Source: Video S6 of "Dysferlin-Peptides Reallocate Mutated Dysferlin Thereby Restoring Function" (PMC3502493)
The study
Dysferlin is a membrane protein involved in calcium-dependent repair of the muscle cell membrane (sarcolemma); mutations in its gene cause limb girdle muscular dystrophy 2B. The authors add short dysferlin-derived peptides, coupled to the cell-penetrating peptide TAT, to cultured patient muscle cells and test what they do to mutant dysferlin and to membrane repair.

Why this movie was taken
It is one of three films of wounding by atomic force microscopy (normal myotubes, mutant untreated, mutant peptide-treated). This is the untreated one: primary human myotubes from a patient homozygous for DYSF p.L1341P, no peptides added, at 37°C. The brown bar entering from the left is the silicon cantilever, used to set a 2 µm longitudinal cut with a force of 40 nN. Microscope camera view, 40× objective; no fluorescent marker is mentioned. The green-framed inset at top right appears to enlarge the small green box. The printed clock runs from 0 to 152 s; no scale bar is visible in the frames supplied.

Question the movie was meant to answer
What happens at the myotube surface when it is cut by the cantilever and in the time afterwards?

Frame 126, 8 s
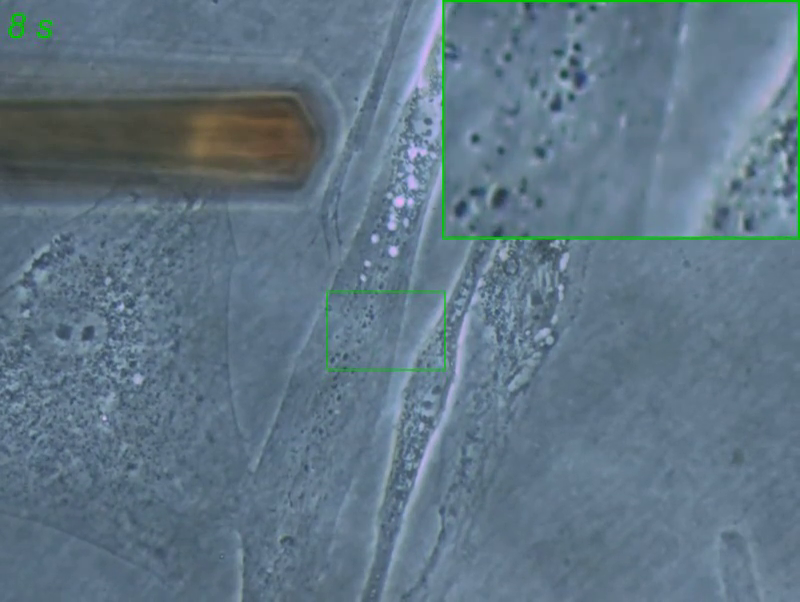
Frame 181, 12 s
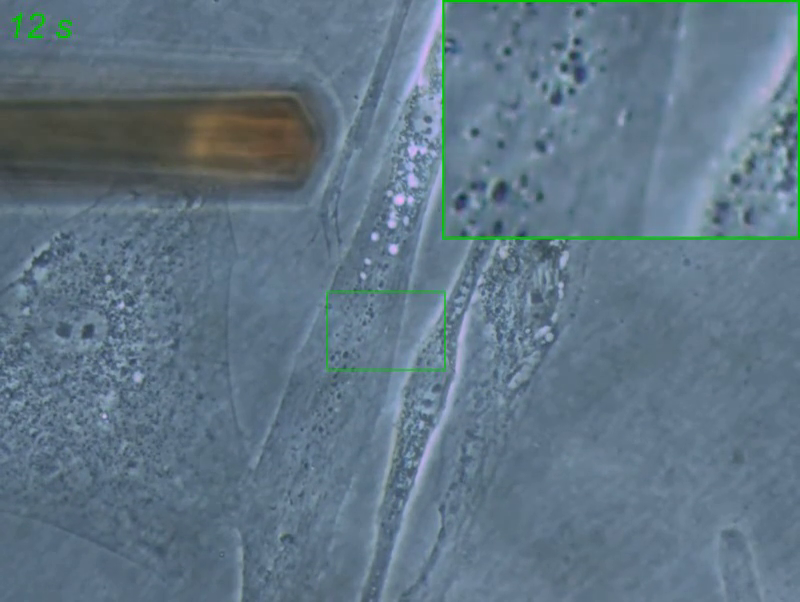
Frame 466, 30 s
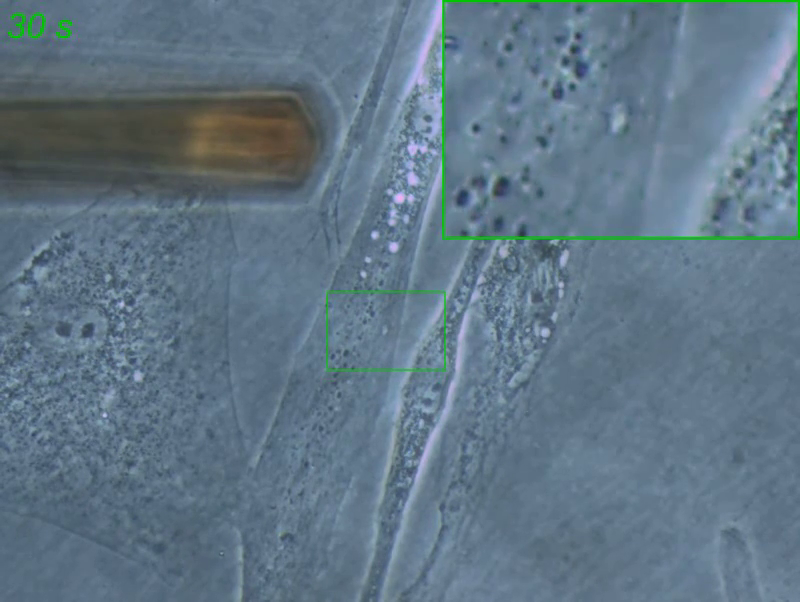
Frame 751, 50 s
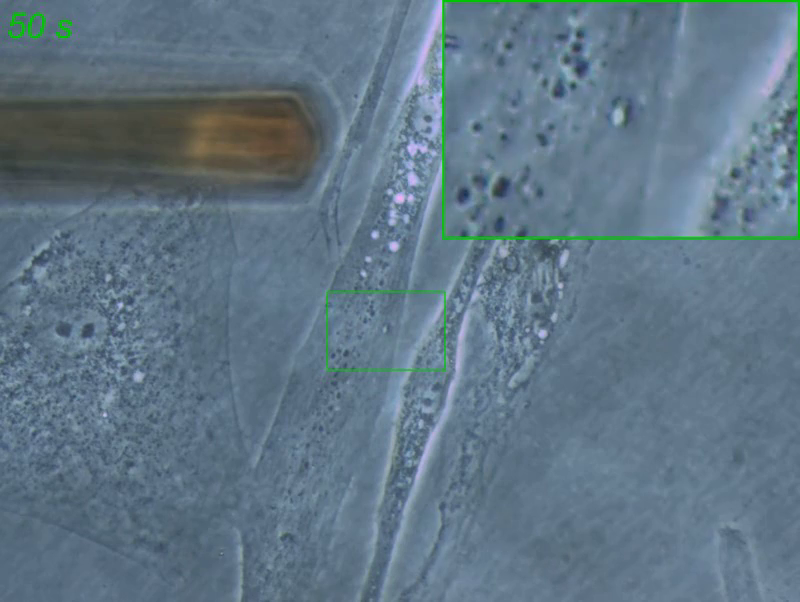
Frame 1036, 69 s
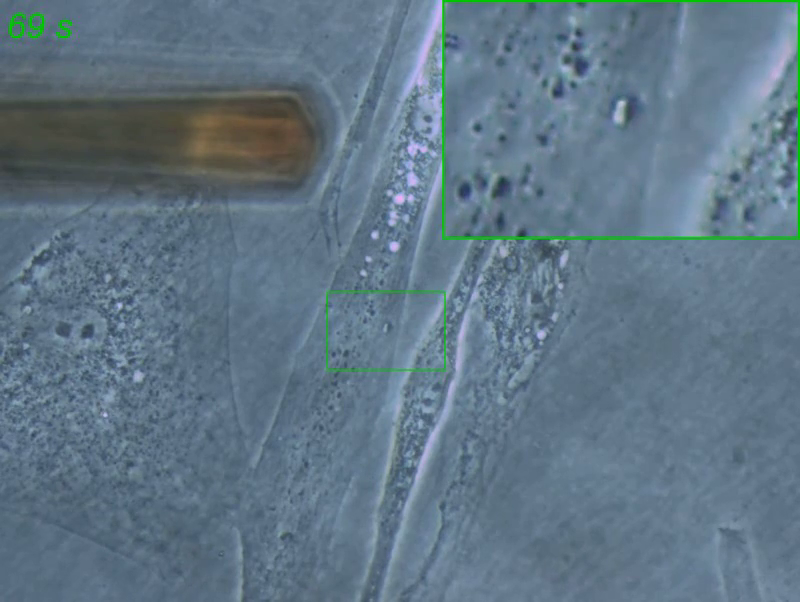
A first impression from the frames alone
One end of the cut grows into a lasting body while the rest of the track fades. Seen: the pale streak fades along most of its length by about 12 s. Its upper end becomes a speck that grows to about three times its 12 s area by about 22 s and is still present at 152 s. Inference: one cut gives two outcomes along its length, so either the tip breached the sarcolemma only at that end (elsewhere just folding membrane), or closure succeeded along the track and failed at one point. Growth over about 10 s is slower than expected for elastic recoil and fits water or membrane being added at an unsealed spot. It fits weak repair with L1341P dysferlin, but a sealed bleb or scar could look the same.

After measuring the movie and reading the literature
Probe scratch fades except where the tip pressed
In the one untreated patient muscle cell filmed, most of a fine probe scratch faded within about 15 seconds, but the end where the probe tip had rested grew into a small body that changed form for over a minute and was still there at the end; whether the membrane was still open there was not tested.

No AFM film carries a dye, membrane marker or force trace, so breach and failed resealing cannot be tested here, and there is one cell per condition.

What is seen is clear. When the cantilever lifts off this untreated L1341P myotube, a pale streak about 28 main-field pixels long is left where no mark had been. The middle of the track falls to near background by 12-20 s, though it rises weakly again later, while the upper end brightens and its bright area grows from 112 inset pixels at 12 s to about 300 at 22 s. The first reader's numbers hold. Granule contrast and drift are too steady for focus or movement to make the body.

The description stops too early. After about 40 s the bright part shrinks and a dark crescent opens beside it; this change of form holds at all four thresholds tried, while the amount of later growth depends on threshold. After about 85 s the area is steady to the end.

Why that end? The mark is centred on the tip notch in 3 of 3 AFM cells, and in this cell that end was about twice as bright as the track before any growth. I infer that the injury was deepest where the tip pressed and that the rest was largely a dent or fold. That favours the reader's first alternative over unequal closure of an equal wound, without showing breach. A bleb, vacuole, open lesion or repair plug cannot be told apart; human myotubes form a dense cap at wounds in about a minute.

The other cells narrow the claim. The peptide-treated cell's mark also fades unevenly, from 975 to 25 pixels by 48 s, with a faint remnant at its longest-lasting part. After 4 of 4 contacts in the two other cells no bright body grew. But the normal cell is not clean: a weak spot, about 10-13 grey levels, stays to 47 s after the first contact, and a dark cluster lies at the tip site from 97 s, after the third. So persistence alone does not separate mutant from normal; only the large bright growth does, in 1 of 1 wound, and tip force, cell thickness and wound count also differ.

The paper already arrows this object at 6, 20 and 90 s in Fig. 4D-F and says the lesion continuously increases in size. The fading track, the tip position, the change from bright to dark and the plateau are refinements I did not find in its text. The plateau qualifies 'continuously'. Interest is low to moderate.

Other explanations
1. An evenly breached track that closed everywhere except one end (the reader's second alternative): about 15%. For: the paper reads the object as an unrepaired lesion that enlarges. Against: the track was uneven from the first frames and is also uneven in S7.
2. A completed repair (plug, cap or scar): about 18%. For: plateau after about 85 s; human myotubes form a dense cap in about a minute that lasts tens of minutes; a dark cluster also lies at the tip site in the normal cell after its third contact. Against: caps were described by annexin label and electron microscopy after laser wounds, not in this contrast.
3. Membrane or debris lifted or left by the tip on withdrawal: about 5%. For: location at the tip in 3 of 3 cells. Against: slow growth and later dark phase.
4. Focus, drift or display artefact: about 2%. Against: granule contrast and drift.

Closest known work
Nearest, opened: PMC3502493 (source, passages and Fig. 4): same cell, same growing and lasting object. Left over: it sits at the tip position while the track fades, and it passes from bright to dark and stops growing.
PMC7409186 (passages opened): annexin-A6 cap at laser wounds in human myotubes, formed in about one minute, dense membrane outside the cell, lasting tens of minutes. Same: focal lasting body on this time scale. Differs: laser, fluorescence and EM, read as repair.
PMC8877144 (passages opened): same group; annexins gather in a dense cap within about 65-90 s of laser wounding. Same differences.
PMC5031802 (passages opened): repair patch in zebrafish and human cells; states that Dysf or AnxA6 knock-down gives a malformed patch. Differs: laser wounding, fluorescence.
PMC3274833 (passages opened): dysferlin-deficient myotubes did not regain integrity in 280 s after laser wounding. Differs: dye influx.
PMC7565960 (passages opened): cites annexin-driven blebbing and shedding.
PMC3776555 was opened but the search words had no match. PMC5696365 was seen only as a search abstract.

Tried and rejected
Inset-only artefact: rejected. Focus drift as cause of the body: rejected by granule contrast. Pre-existing granule: rejected. Stroke direction: not resolved (2.25 px in S6; 0.2 px in S7), no claim made. Conversion to µm: scale bar read by eye gives about 0.2 µm per main px and a track of about 6 µm against the stated 2 µm; too rough to build on.
Withdrawn from my first version: that the normal cell's speck was gone by about frame 121 and that three contacts leave no lasting body. Measured, the spot falls from 24.2 grey levels at 5 s to 6.1 at 13 s, then reads 9.5-12.6 from 20 to 47 s (other sites 0.6-1.0, sd 2-3). It is 30.6 after contact 2 and 12.5 by 82 s; 31.1 after contact 3 and 2.4 by 97 s. After contact 3 a dark cluster of about 140-160 inset px (control 12-19) lies at the site from 97 to 109 s. It could be moved granules or a wound body, and the site had been hit three times.

